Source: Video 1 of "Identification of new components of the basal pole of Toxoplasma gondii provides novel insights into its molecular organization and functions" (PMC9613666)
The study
The authors look for proteins of the basal complex, a cytoskeletal structure at the rear end of the Toxoplasma tachyzoite, map them, and test what they do by depleting them with an auxin-inducible degron (mAID).

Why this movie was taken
It is the no-auxin control of a pair; the other movie shows the same strain after 48 h of auxin. The match rests on file order; no label in the frames states the treatment. The strain is BCC1-mAID-3HA/MyoJ-2Ty. Parasites multiplied for 36 to 42 h at 37°C in human U2OS cells on poly-L-lysine-coated glass, and release was spontaneous, not drug-induced. Single panel, greyscale transmitted-light view, no fluorescent marker shown. Recorded at about 1 image/s for about 20 min; the printed clock runs from 00 to 1104, apparently seconds (no unit printed). The file repeats frames: about 346 of 1037 are distinct. Scale bar 10 µm.

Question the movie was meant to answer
How do these parasites behave during natural egress and immediately afterwards, when BCC1 has not been depleted?

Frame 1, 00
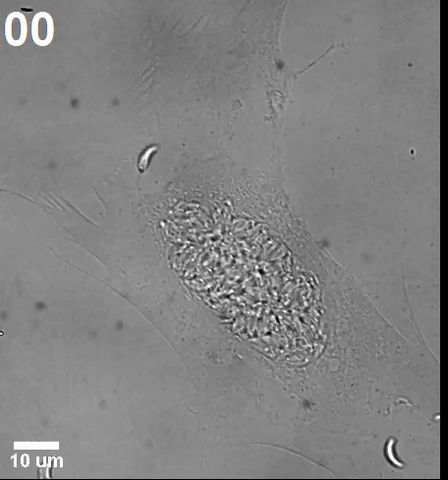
A U2OS cell carries a mature brood of Toxoplasma tachyzoites inside a parasitophorous vacuole, the membrane-bound compartment where they replicate. Each mother builds two daughters inside itself, and siblings normally stay joined at their rear ends through a residual body, giving rosettes. The basal complex caps that rear end. In earlier work its motor, MyoJ, together with actin, was needed to constrict the pole and keep siblings connected. BCC1 is tagged for degradation but should be intact here, so this brood shows how parasites with a normal basal pole leave and move. From other studies, egress begins when calcium signalling triggers microneme secretion; perforin-like protein 1 weakens the membranes, and MyoA-driven gliding carries parasites out.

Egress has not started for this brood. The tachyzoites remain tightly packed in a mass roughly 50 by 20 µm with a smooth boundary at one end, and some lie side by side or fan out, consistent with rosettes. That size fits several rounds of division, though adjacent vacuoles could be contributing. The host is still spread and granular around them. Crescent-shaped tachyzoites already outside, about 7 µm long, probably came from another host cell. One frame cannot show whether the packed parasites are already motile.

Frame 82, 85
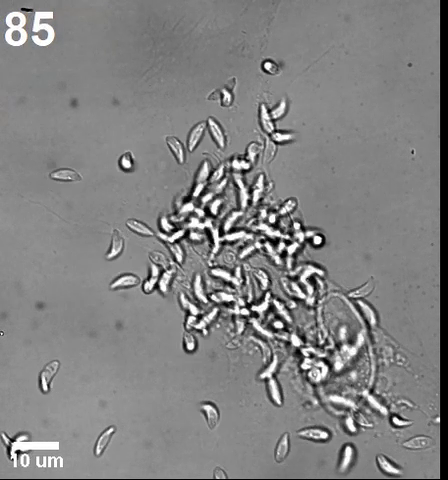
The brood has broken out, and the host cell is dying around it. Release spreads along the vacuole within seconds: the first parasites push out at the end away from the host nucleus by clock 4–6, and the nucleus end, still smoothly bounded at 10, breaks up by about 19. That fits one spreading breach or activation signal better than independent exits. Parasites then clear the middle, leaving a ring of crescents by 23–29, and since then scatter more slowly, some 20–30 µm beyond the old vacuole. The host's cytoplasm has thinned and become vesicular, its fine edge structures have faded, and its nucleus has stood out since about 13, with small round spots that are probably nucleoli. The parasites' sharp gain in contrast also fits permeabilisation: diluted host cytoplasm no longer matches their refractive index.

The tachyzoites bend, reorient and leave in several directions, and some stand on end, so active MyoA-driven gliding probably does most of the dispersal. Many now lie alone, so sibling connections evidently can be severed; whether the touching groups are still joined at their basal poles is unclear. Several pale rings about 2 µm across appear in the cleared centre by 23, and one stays near the same place to about 73. They look unlike upright parasites, which are bright with a dark rim, so they may be residual bodies, though host vesicles are possible.

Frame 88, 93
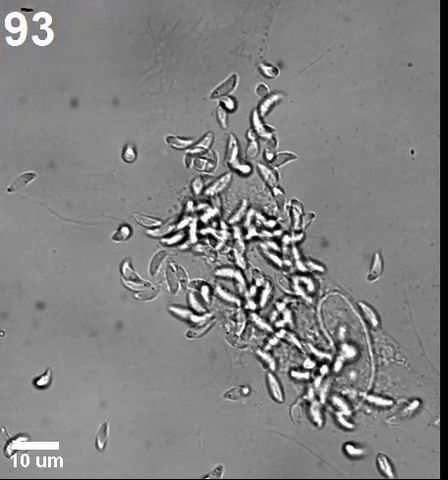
The freed tachyzoites are now gliding in earnest, each on its own course. The clearest is a lone parasite beside the brood that travels about 9 µm further out in 8 s, roughly 1.1 µm/s, within the range reported for actin–MyoA gliding. It tilts as it advances, which may reflect helical gliding. Fluid flow is unlikely to explain this, because two parasites below the host move several micrometres back toward it while another leaves past the nucleus. A few others only pivot or stand on end, perhaps twirling.

The core of the brood loosens unevenly: parasites at its edges spread, exposing granular host remnant, while the centre stays crowded and the basal connections there remain unresolvable. The pale ring is no longer clearly visible, probably hidden by moving parasites.

Over the host nucleus, one elongated bright body shifts and bends, so it is probably a parasite; the small round spots there stay fixed, as nucleoli would.

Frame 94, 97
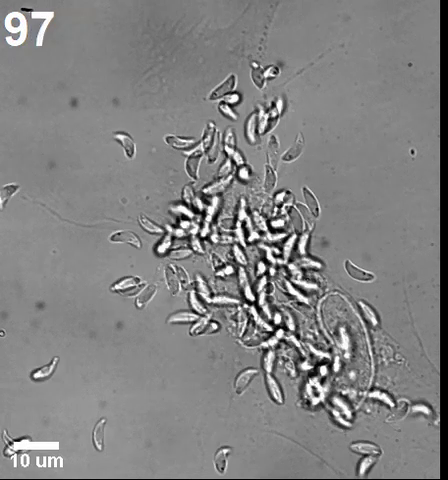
Several freed tachyzoites are settling from standing on end to lying along the glass, probably as more of their length adheres to it. Two beside the brood, seen nearly end-on at first, tip over within 2 s and show full crescent profiles; a third below the brood lies down more gradually. In other studies, tachyzoites move between upright twirling and circular or helical gliding, but this interval is too short to identify each mode.

Movement is intermittent. The parasite beyond the nucleus swings flat, advances 3–4 µm in the first 2 s, then nearly stops, while the far outlier keeps going outward at up to about 1 µm/s. A flat side-by-side pair at the brood's edge barely moves, perhaps because it is resting or firmly attached.

The core loosens further as individuals slide and rotate apart. Nearby, a few still converge at their tips, but whether by shared basal poles or chance contact is unclear. A small round body is visible in the core again, possibly the earlier one.

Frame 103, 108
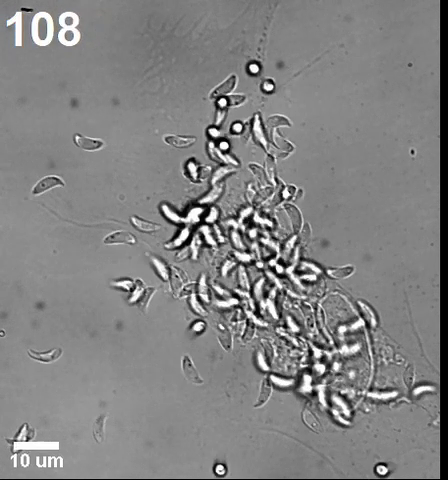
The tachyzoites switch back and forth between gliding flat and standing upright, so the settling I described before was one half of a cycle. By clock 108 several above and below the brood are compact, end-on profiles, and one beneath the host holds this pose in place from about clock 104. Known twirlers spin while anchored by their rear end, and these are probably doing that, though rotation is not resolved.

Others glide without a shared heading. A touching pair below the host separates by clock 102: one glides about 13 µm, toward the host (1.2 µm/s), while the other ends upright. An outlier moves about 8 µm outward as the parasite beyond the nucleus returns to the host margin and stalls, arguing against flow.

One group at the brood's flank stays together, its members radiating from a common centre. Persisting basal connections are plausible, but their poles are not identifiable. Over the host nucleus, the bright body resolves into two reorienting bodies, supporting their identity as parasites.

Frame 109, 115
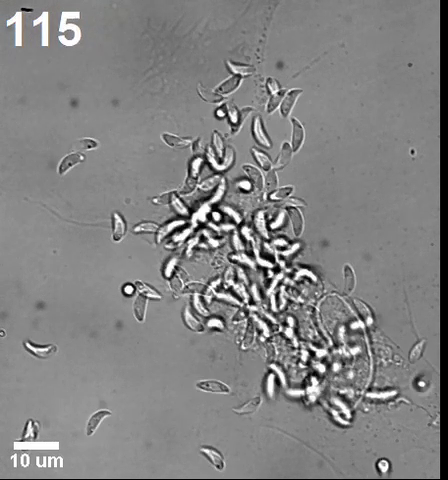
The tachyzoites' attachment to the glass is cycling within seconds. Most of the upright parasites above the brood have lain down again, the lower ones by clock 110 and the uppermost two by 112–115. Two at the host's lower edge rear up and drop back between 108 and 112, while one in the trio beside the brood stays upright from 110. These unsynchronised switches suggest that each parasite controls its own adhesion, probably by engaging and releasing surface adhesins coupled to actin–MyoA.

Outlying parasites turn rather than simply flee: the far one that had been heading outward comes back about 7 µm and by 112 nearly touches its neighbour, consistent with circular gliding.

The flank group shows a clear rosette at 110–112, its members splaying and bending around a shared centre, and a smaller convergence appears in the core. Because they move actively yet remain together, surviving basal connections become more plausible, although crowding could also hold them. By 115 the rosette has become less symmetrical, but it has not dispersed.

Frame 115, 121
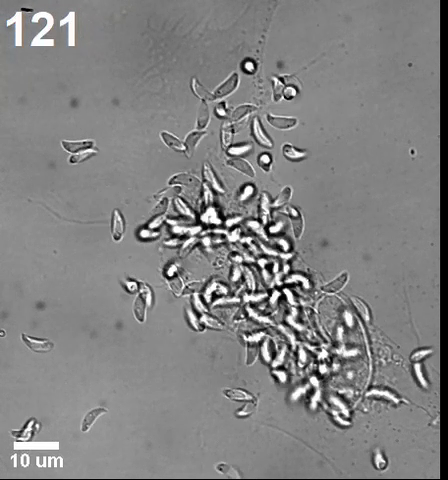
The freed tachyzoites continue to cycle between attachment states, and some hold one state much longer than others. One at the brood's flank rears up by clock 117, lies down by 119 and is rising again by 121. Another, above the brood, stays upright on almost the same spot throughout, fitting rear-end anchorage and twirling. An outlier below the host stands at 117, then tips over and moves outward.

Contact between parasites is not proof of sibling attachment: two that were separate below the host meet by 121, and beyond the nucleus an upright one lies down against its neighbour. The upper flank group nevertheless remains clustered while its members bend and shift, so surviving basal connections remain possible but unproven.

Above the brood, parasites spread farther apart, exposing more granular host remnant.

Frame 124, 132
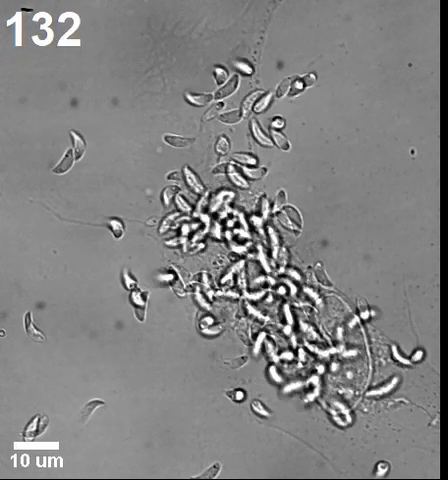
The freed tachyzoites are very active but gain little ground over these 11 s, probably because gliding, pivoting and twirling mostly keep them turning in place. A lone one beside the brood repeatedly tilts and lies flat within about 2 µm of the same spot, as if one end were anchored. The long-standing upright parasite above the brood finally tips over by clock 125, and one at the flank follows by 127.

Contact again proves a poor guide to kinship. The two that met below the host are apart by 132. The far pair swings from side by side, through crossing, to end to end without separating, and the pair beyond the nucleus stays hinged at its tips; adhesion or chance contact could explain either.

The upper flank rosette loses its single centre by 127 and regroups into two looser clusters. This weakens the case that one residual body holds the whole group, although smaller sibling sets could still be joined basally.

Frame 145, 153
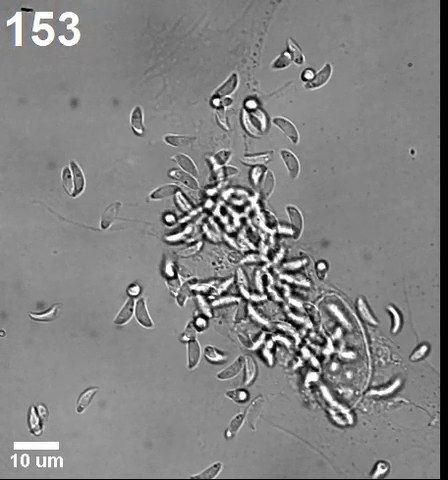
The tachyzoites keep leaving the brood one by one, with gliding, pauses and upright phases still interleaved. The flank below the old vacuole sheds most: crescents collect at its edge by clock 142 and spread apart as single cells or touching pairs by 153. Above the brood, one parasite covers about 9 µm along a bending path between 138 and 153 (0.6 µm/s), probably circular gliding, while a flat neighbour scarcely moves.

Some groups outlast this shuffling. In the core, several parasites radiate from one centre from about 134 to 153, pivoting but not dispersing. Outside, the trio persists, with two flat members splayed from an upright third by 148, and the far pair refolds from end to end to side by side. Surviving basal connections would explain all three, but the poles still cannot be identified.

A small ring with dark granules stays put in the bared remnant while parasites move around it, so it is probably residual body or host vesicles rather than an end-on parasite.

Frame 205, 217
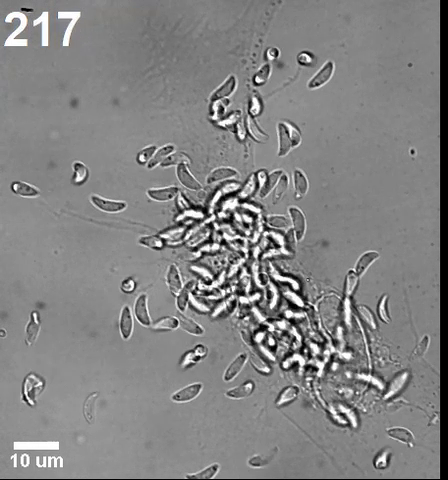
The freed tachyzoites keep leaving, and two of the three small groups I had suggested might still be joined basally come apart. The far pair has separated by clock 163: one member stays near the old site while the other lies several micrometres off. The trio beside the brood also loosens by 163, leaving an upright parasite clear of two flat ones. Both groups were therefore probably held by contact or by weak links that motility breaks.

The core keeps its radiating arrangement around changing members, so a shared basal connection there is possible but unresolved. The granular ring stays put beneath it.

Motility remains uneven. Between 206 and 217 an outlier travels about 10 µm outward (0.9 µm/s), whereas a crescent at the brood's edge lies flat and nearly still throughout, so adhesion alone does not drive gliding. Parasites beside the host nucleus project past its margin from about 195, one behind another by 217.

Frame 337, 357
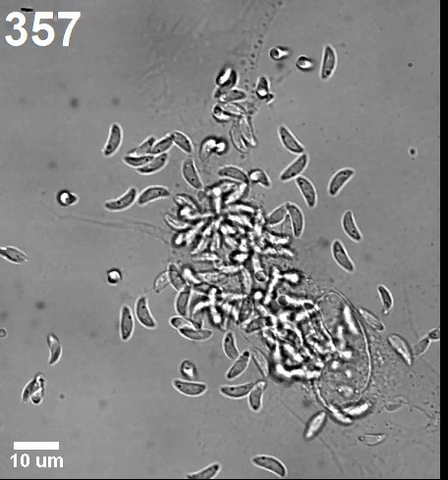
Motility is running down across the brood, and dispersal slows with it, probably because more of the freed tachyzoites have settled flat on the glass while their gliding motor is idle or only intermittently engaged. Parasites both inside and outside the core change less over a few seconds than at clock 217, while the area covered by parasites outside the core creeps up by only about 15%. Along the nucleus-facing flank, six or so crescents keep nearly the same positions and orientations from about clock 310 to 357, and a pair on the opposite flank hardly moves throughout. Others still reorient, so paralysis is not general. Two distant parasites stay upright at almost the same spots, consistent with rear-end anchorage. One of them sits at the end of a thin fibre running from the host, so it may be holding host material as well as glass.

The core has not emptied almost six minutes after rupture. By 357 its members form a clear radial rosette at its upper end and a smaller star below, and one V-shaped pair stays together at its tips throughout. Persistent basal connections would fit, but adhesion could do the same. A smooth ring about 2 µm across stays fixed among the moving parasites, so it is probably a residual body or host vesicle. The host nucleus keeps its outline.

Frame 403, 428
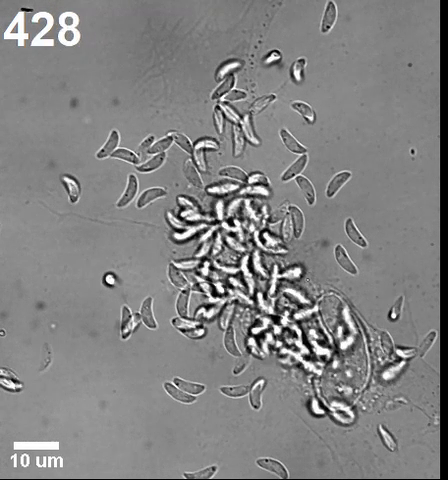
The whole brood, core as well as edge, now moves far less than in the minutes after rupture, which points to a general fall in motor output. Along the nucleus-facing flank, the six crescents have moved only a micrometre or two since clock 357, so they have stayed put for nearly two minutes, probably adherent with little motor output. Parasites in the core still bend and shift, but over a few seconds they rearrange no faster than the parasites around them; crowding may add to this. Others show that motility is not exhausted. One distant parasite, upright at 357, repeatedly tips flat and rises before lying down again by 428, whereas its neighbour stays upright throughout. An outlier above the brood turns and ends about 10 µm further out, moving mostly before 391.

The upper rosette keeps a recognisable centre throughout while its members bend and swing, which strengthens the case for a shared basal connection, although crowding remains possible. The lower star, by contrast, dissolves early as its parasites rearrange. The smooth ring disappears from view by 404 as parasites move there, so whether it is residual body, vesicle or an end-on parasite stays open.

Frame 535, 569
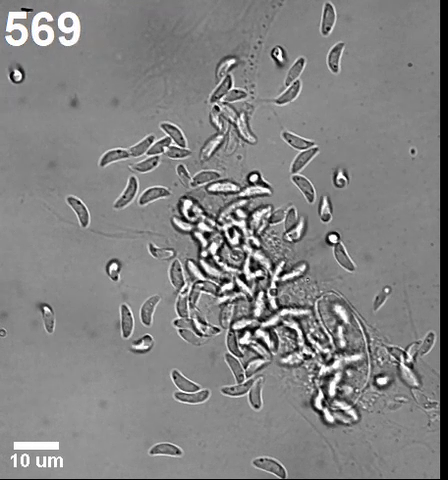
The settled state turns out to be reversible: tachyzoites adhering with little motor output can become active again. Of the six crescents on the nucleus-facing flank, all lie flat through clock 522. By 545 one has reared up and another appears to have left its place or tipped up beside its neighbour, while three further up barely move. They had probably paused rather than run out of energy. On the opposite side, what is probably one parasite works about 20 µm outward, alternately standing and lying flat.

The core thins mainly beside the host nucleus, where the tight knot opens and bares granular remnant as several parasites stretch across the nucleus. The core's upper rosette has lost its clear centre by 569, weakening the case for a lasting shared basal link. A small group above the brood, however, still converges near one point, where crowding matters less; basal connection or local adhesion could hold it. A granular ring is visible in the core from about 498, stationary among the moving parasites, so a residual body or vesicle is likelier than an upright parasite.

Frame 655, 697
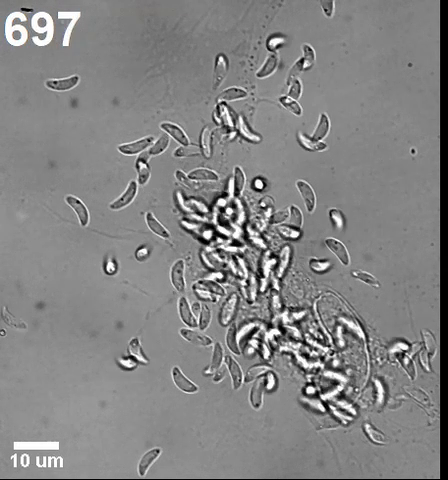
Motility is reviving, and the egressed brood is separating into two knots as gliding and reorientation thin its middle while parasites remain crowded at either end. The core, nearly static around clock 569, now rearranges visibly faster. The wide bridge beside the host nucleus shrinks to roughly a single file of tachyzoites by 676, exposing more remnant, and one parasite lies free beyond the lower end of the nucleus by 655.

Motor output still differs between neighbours. Of two settled crescents below the brood, one has left by 612 while the other scarcely moves in 128 s. A distant outlier alternates between standing and lying flat as it travels about 10 µm, then settles by 676. One far parasite switches every few seconds between a pale, granular look and the sharp outline of a flat crescent from 633 to 697. It also turns and shifts, so it is probably lifting off and resettling on the glass rather than losing its membrane.

A new radial cluster forms in the upper core by 697, after the earlier rosette had dissolved there, so crowding can probably create this pattern without a lasting basal link. Stronger candidates for linked siblings are the convergent group above the brood and an outlying V-shaped pair that stays together while turning, though adhesion could hold either.

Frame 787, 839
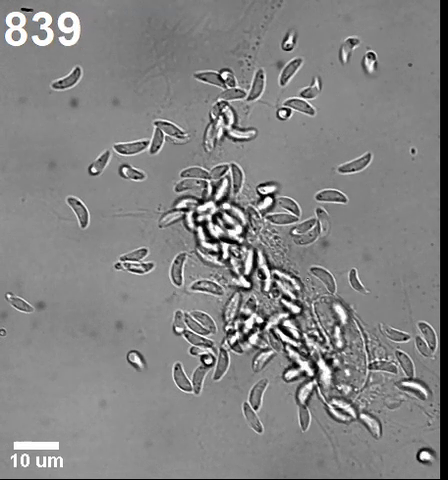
The tachyzoites still in the brood are redistributing, and they undo its apparent split: the thin middle seen at clock 697 fills again from about 744, is crowded by 768, and at 839 a band of parasites still links the two knots. The earlier separation was therefore a passing effect of reorienting motility. The upper core meanwhile thins on its nucleus-facing side, baring granular remnant by 768, with flat crescents collecting beyond it by 815–839.

Both outlying V-shaped pairs have come apart by 720, removing one of my candidates for basally linked siblings. A star beside the lower knot at 768 has also gone by 791. Only the convergent group above the brood persists throughout, so a basal link or local adhesion may still hold it.

Settled parasites keep differing: one far crescent barely shifts in 142 s, whereas another moves out of view by 815.

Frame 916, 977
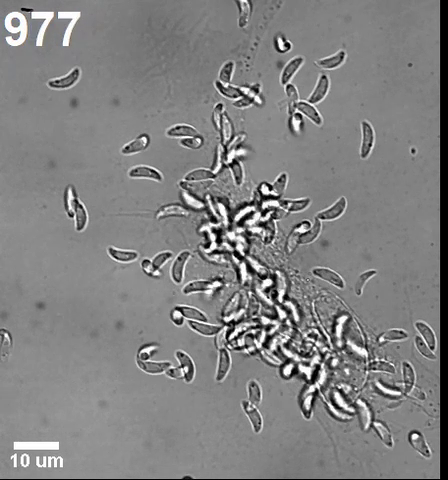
The freed tachyzoites keep making and breaking contacts about 16 minutes after rupture, and the last group I had thought might be linked basally loses its arrangement. The convergent group above the brood keeps its centre to clock 883, then strings out by 907 into a loose file reaching the upper core. Local adhesion or crowding probably held it, although smaller sibling sets could still be joined.

New pairings support that reading. A parasite reaches a previously solitary far crescent by 883, and the two remain close, one rearing up at times, before lying tip to tip by 977. Below the brood's flank, individuals gather into an end-to-end chain by 977. V-shaped pairs and chains can therefore form after egress, making them weak evidence of retained siblings.

Motor output still varies: one far crescent and the pair beyond the nucleus barely shift in 138 s. The link between the two knots narrows again, nearly to single file, consistent with continued reshuffling rather than steady dispersal.

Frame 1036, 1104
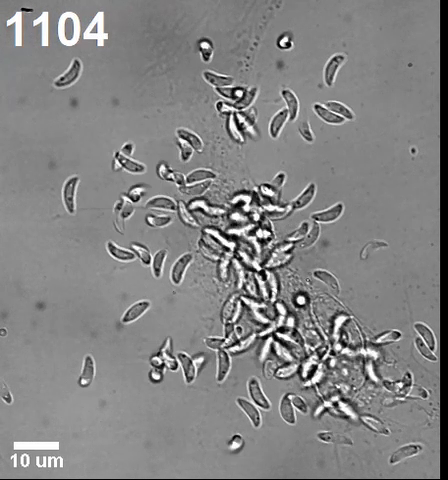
The freed tachyzoites are still motile and still only partly dispersed when the movie ends, about 18 minutes after rupture. The file above the brood breaks from the upper core, leaving roughly 10 µm of granular remnant bare, and its members gather into a star by clock 1020, loosen by 1062 and converge again by 1104. Membership cannot be traced, so re-formation is at least as plausible as a retained basal link. The lower core likewise shows radial patterns near one spot at 1020 and 1104.

Other contacts come and go. The far tip-to-tip pair separates by 1083. The end-to-end chain breaks up by about 1006, a similar row forms on nearly the same spot by 1088, and by 1104 it has collapsed into a small cluster. A parasite beside the host nucleus rears up by 1083, tips over briefly around 1088 and stands again on the same spot to the end, so one end is probably anchored. Several flat crescents and the pair beyond the nucleus barely move.

With BCC1 presumably intact, this brood therefore escapes quickly, individuals can separate and glide, and lingering clusters keep remodelling. Whether some siblings stay basally joined remains unresolved without a pole marker.

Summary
Toxoplasma tachyzoites multiply inside a vacuole, then break out of their host cell and move by adhesion coupled to an actin–MyoA motor known from other work. Here a packed brood is intact at clock 00; parasites push out at the end away from the host nucleus by 4–6, and release reaches the nucleus end by about 19. By 85 the host cytoplasm is thinned and vesicular, consistent with permeabilisation. Individuals then glide at up to about 1.2 µm/s, turn, and switch within seconds between lying flat and standing upright, probably twirling (93–132). They leave singly, without a shared heading, and most of the spread is complete by about 130. Motility runs down in core and edge alike to a low around 300–570, with many parasites flat and nearly still. Some crescents that paused for minutes move again by 545, and the core partly revives by 640–700, so adhesion and motor output appear to be controlled separately in each parasite. Dispersal stays incomplete: the core splits into two knots (676–697), refills (744–839) and narrows again by 977. Radial groups, pairs and chains dissolve and re-form through 1104, showing that contact alone does not identify siblings still joined at their basal poles.

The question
The movie answers partly. It shows clearly that this brood escapes naturally within about 20 s, that many parasites separate and glide alone (93–153), and that motility persists to the end (1104), with pauses and upright phases. It does not settle whether siblings stay basally connected. Radiating groups at 110–112, 357 and 1104 look like rosettes, but the ones I followed longest lost their arrangement, and pairs and chains also formed after egress. Poles carry no visible marker. The no-auxin label is inferred from file order. In the paired movie, presumed auxin-treated, the brood also bursts within about 10 s and many parasites still crowd the host remnant 17 minutes later. Fast release and lingering are therefore not enough to reveal a BCC1 effect. Each condition is one brood, so replicates are needed.

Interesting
Parasites linger and regroup on the host remnant for about 18 minutes while others travel away. They may adhere to remnant material or one another, or retain some basal links. The lingering is clear, the cause uncertain; its presence in both movies of the pair argues against a role for BCC1 alone. A basal-pole marker, MyoJ-2Ty replaced by a live fluorescent tag, with single-cell tracking would distinguish these.

Motility falls to a low at about 300–570 and then partly returns, with some settled crescents moving again by 545. Fluctuating calcium or adhesin turnover could gate the motor independently in each parasite. I am fairly sure of the pause and revival and speculative about the cause. A calcium reporter such as GCaMP, with CDPK1 inhibition, would test it.

The host's thin upper edge, continuous at 00, becomes a row of beads by about 96 that persists to 1104. Membrane pearling after cortical actin collapses could explain this, as could fragmenting retraction fibres. Confidence is moderate for the beading and low for the cause. Membrane and actin labels in the host, with PLP1-deficient parasites or detergent lysis for comparison, would help.

